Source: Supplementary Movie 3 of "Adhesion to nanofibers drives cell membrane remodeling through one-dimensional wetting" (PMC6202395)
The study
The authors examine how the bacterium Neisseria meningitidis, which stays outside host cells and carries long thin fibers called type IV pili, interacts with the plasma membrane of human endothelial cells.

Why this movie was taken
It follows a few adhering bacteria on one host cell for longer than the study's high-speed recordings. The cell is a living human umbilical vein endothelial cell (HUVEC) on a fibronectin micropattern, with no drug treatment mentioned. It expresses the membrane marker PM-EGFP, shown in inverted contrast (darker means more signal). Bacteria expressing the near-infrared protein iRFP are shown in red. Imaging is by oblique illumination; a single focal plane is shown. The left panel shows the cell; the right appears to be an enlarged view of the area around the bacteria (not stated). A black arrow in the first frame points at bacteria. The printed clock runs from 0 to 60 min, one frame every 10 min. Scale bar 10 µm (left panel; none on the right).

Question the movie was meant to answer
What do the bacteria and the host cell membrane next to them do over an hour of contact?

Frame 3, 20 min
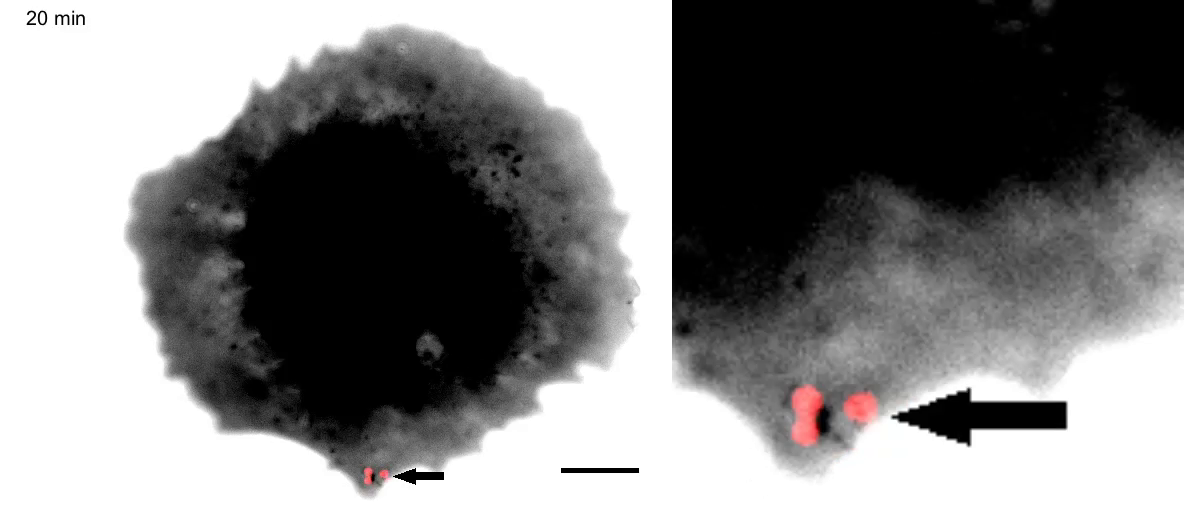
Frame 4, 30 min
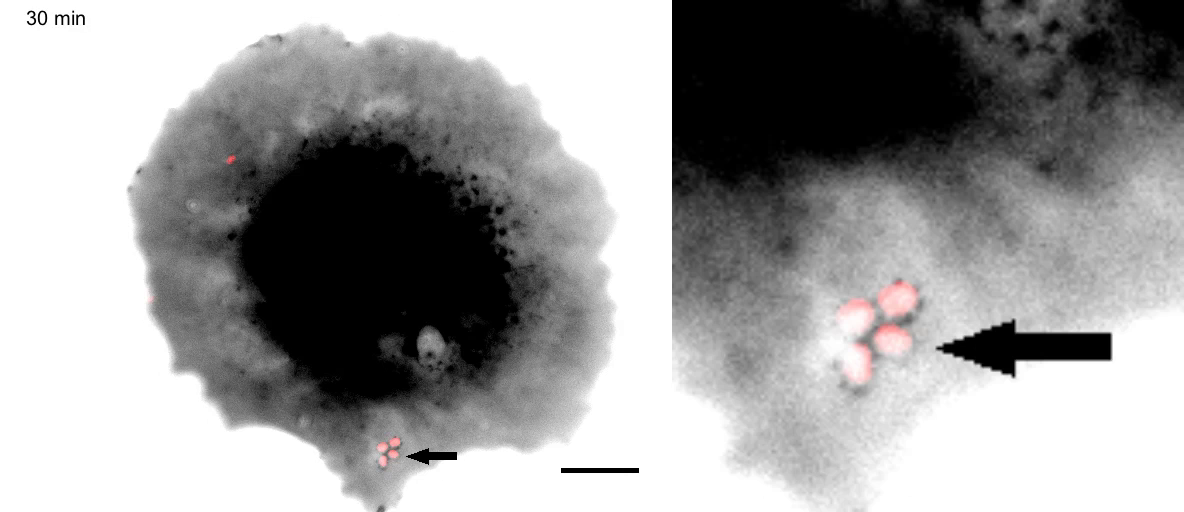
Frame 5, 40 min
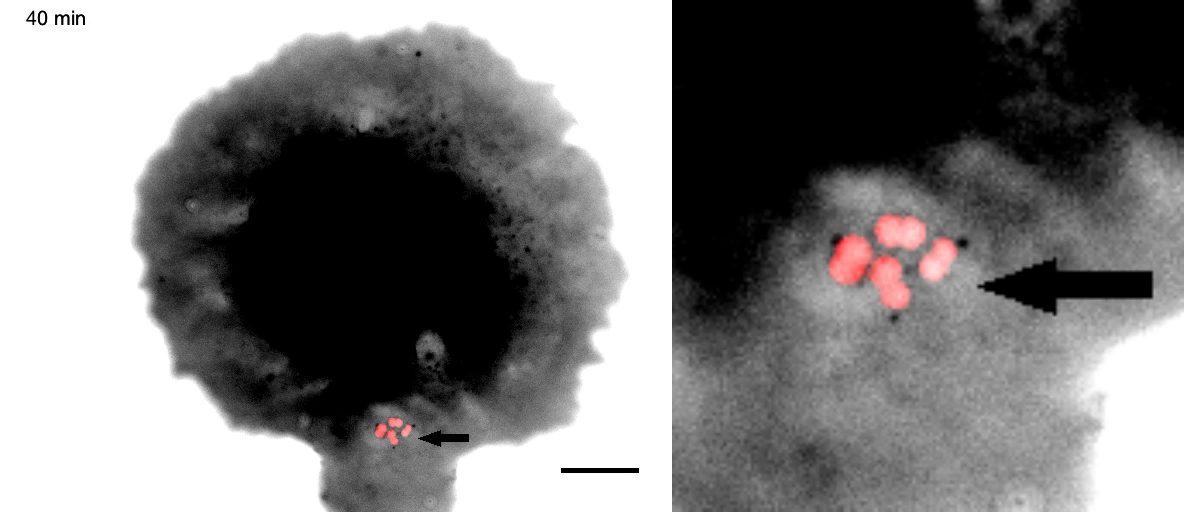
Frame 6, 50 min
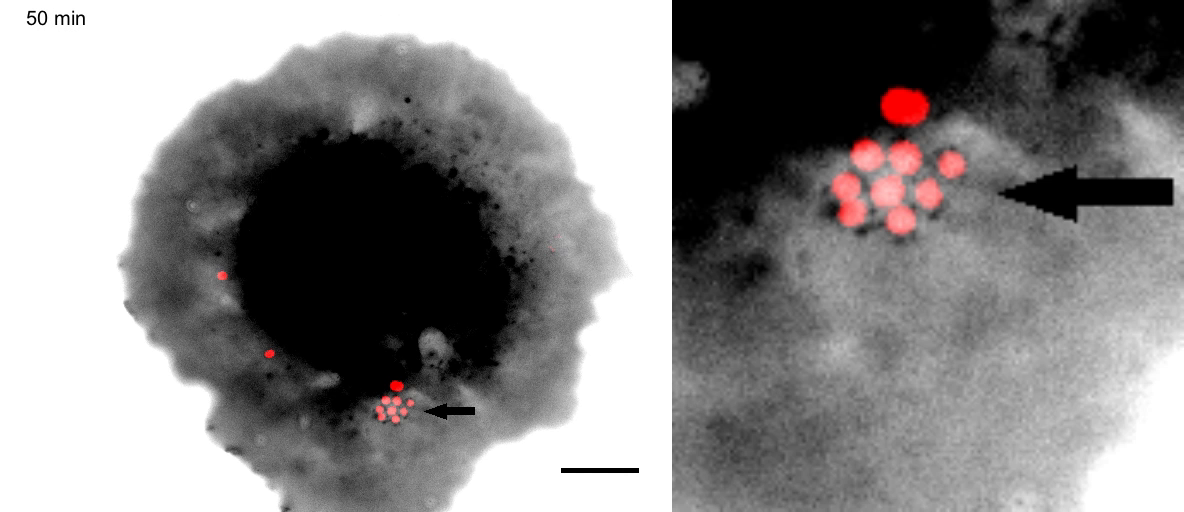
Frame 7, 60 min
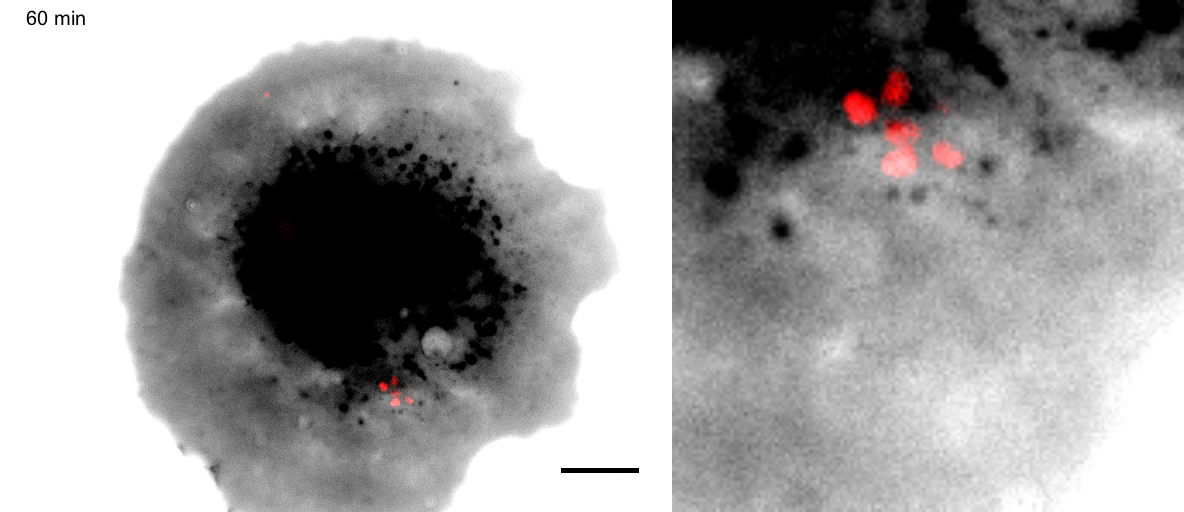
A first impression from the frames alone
Inward travel of the bacteria and outward growth of the host corner begin in the same interval. Frames: from 0 to 20 min the bacteria stay at the pointed corner. Between 20 and 30 min the corner starts to extend and the bacteria start moving toward the cell body. They continue at roughly 2 to 3 µm per 10 min, about 11 µm in total, while the lobe widens to nearly 30 µm. The pale inclusion in the cell body does not shift in that direction, so stage drift is not the cause. Established knowledge: protruding lamellae drive cortical actin rearward. Inference: switching on protrusion may also switch on a rearward conveyor that carries membrane-anchored bacteria. The reverse is possible: bacteria leaving the tip may release protrusion there. The slow speed and the group's cohesion fit passive carriage better than free pilus twitching, but neither is shown.

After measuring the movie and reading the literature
Bacteria move inward as host edge grows outward
In one human blood-vessel cell, a small group of meningococci sat still at a pointed corner for 20 minutes, then moved about 10 µm towards the cell centre while that corner grew outward into a wide lobe; ordinary inward drift of the cell surface could explain this, but no test of the cause was possible.

The cause cannot be tested here: no actin, beads, mutant or fast frames cover this hour, and the event is one group in one cell (1 of 1 movie long enough; 0 of 3 other movies opened can test it). What follows separates what is seen from what is inferred.

Meningococci stick to the outside of endothelial cells and multiply there. In this movie two bacteria sit beside the pointed corner of one micropatterned HUVEC. SEEN: the group stays within 0.5 µm along the inward axis for 20 min, then moves inward by 3.2, 2.5, 2.8 and 2.0 µm per 10 min, once an extra bright pair at 50 min is left out. Its lower edge gives 9.9 µm. The last step is least certain, because fewer bacteria are visible. The tip is static or slightly retracting until 20 min, leaves the field by 30 min, and the lobe widens from about 3 to 26 µm at a fixed row. The inclusion does not move inward through 50 min and the top edge moves the other way, so drift is not the cause; part of the sideways motion may be shared. The paper's panel shows a fourth bacterium at 20 min hidden by the movie's white background.

Measurements against a local causal link: 6 of 18 remote edge sectors also advance in the onset interval, and 5 of 18 in the interval before, when the bacteria were still. The dark cell-body boundary recedes by about 3.5 µm. The order within the 10 min cannot be known.

INFERRED: passive carriage by slow cortical flow is the best explanation, about 55%. The speed lies in the broad published range for lamellum flow (0.05–2.5 µm/min), is ten times below beads on lamellipodia, and far below twitching on surfaces (abstract). I first took Movie 1 as showing similar drift without a lobe; measurement against a nearby spot and another pair made that unusable.

The paper uses the movie only for protrusions accumulating over divisions. Supplementary Fig. 1c shows the same bacteria without marking the travel or lobe; Figs 1, 2 and 4 do not show it. The nearest paper opened, PMC5299216, shows edge-bound beads carried towards the nucleus with actin. What remains new is a single meningococcal example and its coincidence with local protrusion: an ordinary kind of event, modest in interest, worth checking in the authors' 10 h raw series.

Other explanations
(a) Cell-wide rearrangement, bacteria drawn in with a retracting thick region, no specific link to the local lobe: about 25%. For: 6 of 18 remote sectors advance in the same interval and 5 of 18 in the one before; the dark body's lower boundary recedes from 414 to 402 px at 20–30 min and to 387 px by 60 min at grey level 40, about 3.5 µm. Against: bacteria move about three times further; that boundary also depends on focus and display.
(b) Active pilus-driven crawling: about 12%. For: wild-type, retracting pili; the group reshuffles. Against: meningococci move at about 1.6 µm/s on surfaces (abstract only); the direction is steady. Slow net crawling of an anchored group is not excluded.
(c) Reverse causality (bacteria leaving the tip free it to protrude, or induce the lobe): about 5%. For: order unresolved. Against: sectors without visible bacteria also advance.
(d) Stage drift, re-cropping or group growth: about 3%. Against: inclusion, top edge, and the group's own lower edge.

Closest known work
Nearest opened: PMC5299216 (passages). Beads bound to the lamellipodial edge of 3T3 fibroblasts travel towards the nucleus at the speed of actin, about 46 nm/s; its introduction states as general that small objects bound near the cell edge are carried towards the nucleus. Same: surface particle travels inward from the edge. Differs: inert bead, fibroblast, ten times faster, actin measured.
PMC2535565 (passages): lamellum flow 0.05–2.5 µm/min during edge extension; no bacteria.
PMC2729722 (passages): meningococcal PilC1 lowers motility of infected ME180 cells; host tracking, not bacterial transport.
PMC13458072 (passages): meningococcus-induced branched F-actin in endothelial cells, a possible anchor; no inward transport in the passages found.
PMC5557606 (search result only): EHEC motility by EspFU actin assembly, an active mechanism.
Bartonella aggregates carried rearward on HUVEC lamellae (Dehio and colleagues, 1997) is recalled from memory and was not opened; PMC3083372 (opened) mentions surface aggregates formed through actin rearrangement, PMC3197191 (opened) had no match.
Left as new: one example with meningococci on an endothelial cell, and its coincidence with local protrusion.

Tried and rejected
Movie 1 as evidence of similar drift without a lobe: withdrawn. The arrowed pair moves up about 10 px (1.2 µm) between frames 14 and 41, but a dark spot near the cell edge moves up 11 px in the same time and the other pair moves down about 5 px, so drift or local cell motion cannot be separated. Movie 2's shift was not drift-corrected and is not used. Movie 1 texture shift was dropped because its box held the bacteria and moving arrow. Tracking of two small fixed rings in the main movie failed (correlation about 0.3); by eye one stays put, which says nothing about the stage. Outline phase correlation was dominated by sideways edge changes. Grey level around the group is not used because display brightness varies.

